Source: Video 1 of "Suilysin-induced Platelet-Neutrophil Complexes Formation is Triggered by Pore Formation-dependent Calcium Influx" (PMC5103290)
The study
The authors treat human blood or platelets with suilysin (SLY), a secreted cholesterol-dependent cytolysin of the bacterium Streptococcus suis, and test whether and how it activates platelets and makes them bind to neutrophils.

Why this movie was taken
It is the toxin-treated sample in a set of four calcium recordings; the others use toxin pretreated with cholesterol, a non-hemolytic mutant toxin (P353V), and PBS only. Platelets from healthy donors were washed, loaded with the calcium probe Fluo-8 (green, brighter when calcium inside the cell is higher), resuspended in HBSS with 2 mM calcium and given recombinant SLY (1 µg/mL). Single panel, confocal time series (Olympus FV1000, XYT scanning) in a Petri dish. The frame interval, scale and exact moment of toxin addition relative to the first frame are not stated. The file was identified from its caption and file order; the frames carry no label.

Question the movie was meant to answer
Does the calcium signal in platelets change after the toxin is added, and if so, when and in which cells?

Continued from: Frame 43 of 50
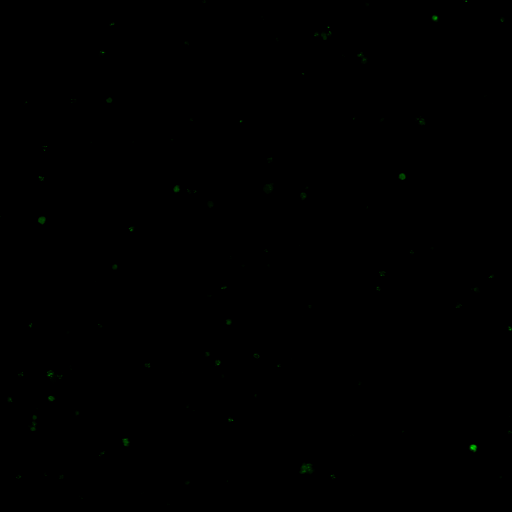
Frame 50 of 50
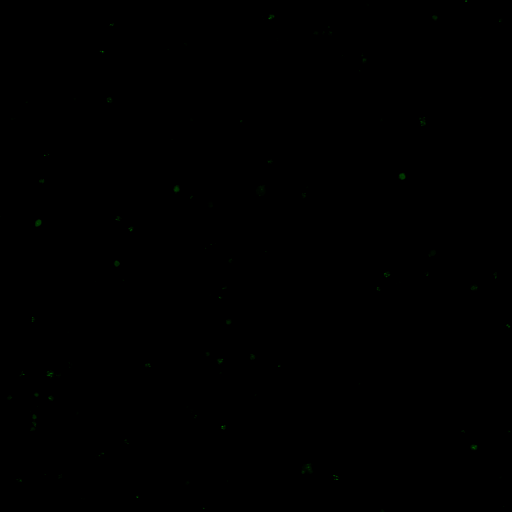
The platelets end the recording mostly losing signal, and one shows the full cycle. An evenly dim, anchored cell in the upper left jumps about tenfold in Fluo-8 signal within a single frame, starts fading in the next and, by six frames after its peak, has lost over nine-tenths of it, leaving a faint, spotted remnant in the same place. Calcium recovery alone should restore the even dim signal, so this strengthens the case for dye escaping through large pores, with some perhaps trapped in organelles.

The bright upper-right and lower-right platelets also fade, the latter becoming patchy, and the lower-left responder shrinks to faint spots. The lower clump dims and looks smaller, through dye loss, turning or detachment, not aggregation.

Two fixed platelets, right and left of centre, keep an even outline and never jump, so not every platelet has responded. Their signal is not constant: it has slid smoothly to about a third of its starting level, probably largely by bleaching, but that is far slower than the collapse of flooded cells. Calcium therefore rises after quiet early frames, abruptly and separately in many cells. This fits pore formation, but the movie has no direct marker of pores.

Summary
Washed platelets hold cytosolic calcium low by pumping against about 2 mM calcium outside. Suilysin, a cholesterol-dependent pore-former, should break that balance by letting calcium run in. Times are frame numbers, because the interval is unknown. Through frame 12 anchored platelets showed no flood: dim ones held their Fluo-8 signal and bright ones faded slowly. Loosely held cells were then swept together by a fluid disturbance. Small, twofold rises came by frame 16. From about frames 21 to 38, scattered platelets jumped one at a time, often within one frame, while close neighbours stayed dim. Some became angular or lobed. Most strong responders fell to half their peak within one to four frames, a few after six or seven, and losses outnumbered new rises from about frame 36. By frame 50 most were faint, spotted remnants. Together, the quiet early frames, abrupt onset and fast collapse fit pore assembly, calcium entry and then probably dye escape. The large clump never grew. That says little about aggregation, which suilysin does cause in plasma through fibrinogen binding [PMC5065993]; these platelets were washed and sparse.

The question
Yes, calcium signal changes, but in individual platelets at different times rather than as a wave. Fixed cells rise first by frame 16, strongly from frame 21, and new onsets continue into the last interval (frames 43–50). Responders include single cells, members of small groups and, in the large clump, one flank from frame 28 and another at frame 37. A few fixed platelets never jump. "After toxin" is answered only partly, because addition time is unknown. The companion recordings support a toxin effect: by the same measure, 33 very large one-frame jumps occurred here, against none with cholesterol-treated toxin, none with the mutant and one with PBS, although this field held more platelets and each is a single recording. PBS also showed several smaller, lasting rises, some with thin processes, so early weak rises here need not be toxin. In bulk assays, 2 mM calcium gave a far larger rise than calcium-free buffer, and the mutant gave none [PMC5065993].

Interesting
Many spent platelets end far below their own baseline with only faint spots (ragged upper-left cell, frames 30, 31 and 43; left-of-centre cell, frames 23, 24 and 50). Platelets that never flood also fade, to about a third, probably largely by bleaching, but evenly and slowly. The one strong PBS responder took 14 frames to lose half its signal and kept an even outline. This could mean dye escapes through pores while some stays in organelles; the related toxin pneumolysin kills platelets by pore formation [PMC8997422]. I am fairly confident of the pattern, moderately of the cause. Co-loading a calcium-insensitive cytosolic dye and adding a membrane-impermeant dye would test it.

Touching platelets respond independently (frames 24 and 27–36). A cell attached to one that flooded at frame 27 flooded itself only at frames 35–36. Pore load may matter more than released ADP or contact, though sensitivity could differ. Confidence is moderate. Labelled suilysin would show whether bound toxin predicts onset, and apyrase or P2Y12 blockade, with calcium-free buffer, would test released agonists and store release.

A few platelets never flood (right and left of centre, frames 1–50). They were among the brightest fixed cells at the start and only faded smoothly. They may bind less toxin, have less accessible cholesterol or repair membranes better; alternatively, their calcium was already high. Absence of a jump is clear, resistance is a guess. Cholesterol-probe staining, a toxin dose series and a final ionophore addition would separate these.

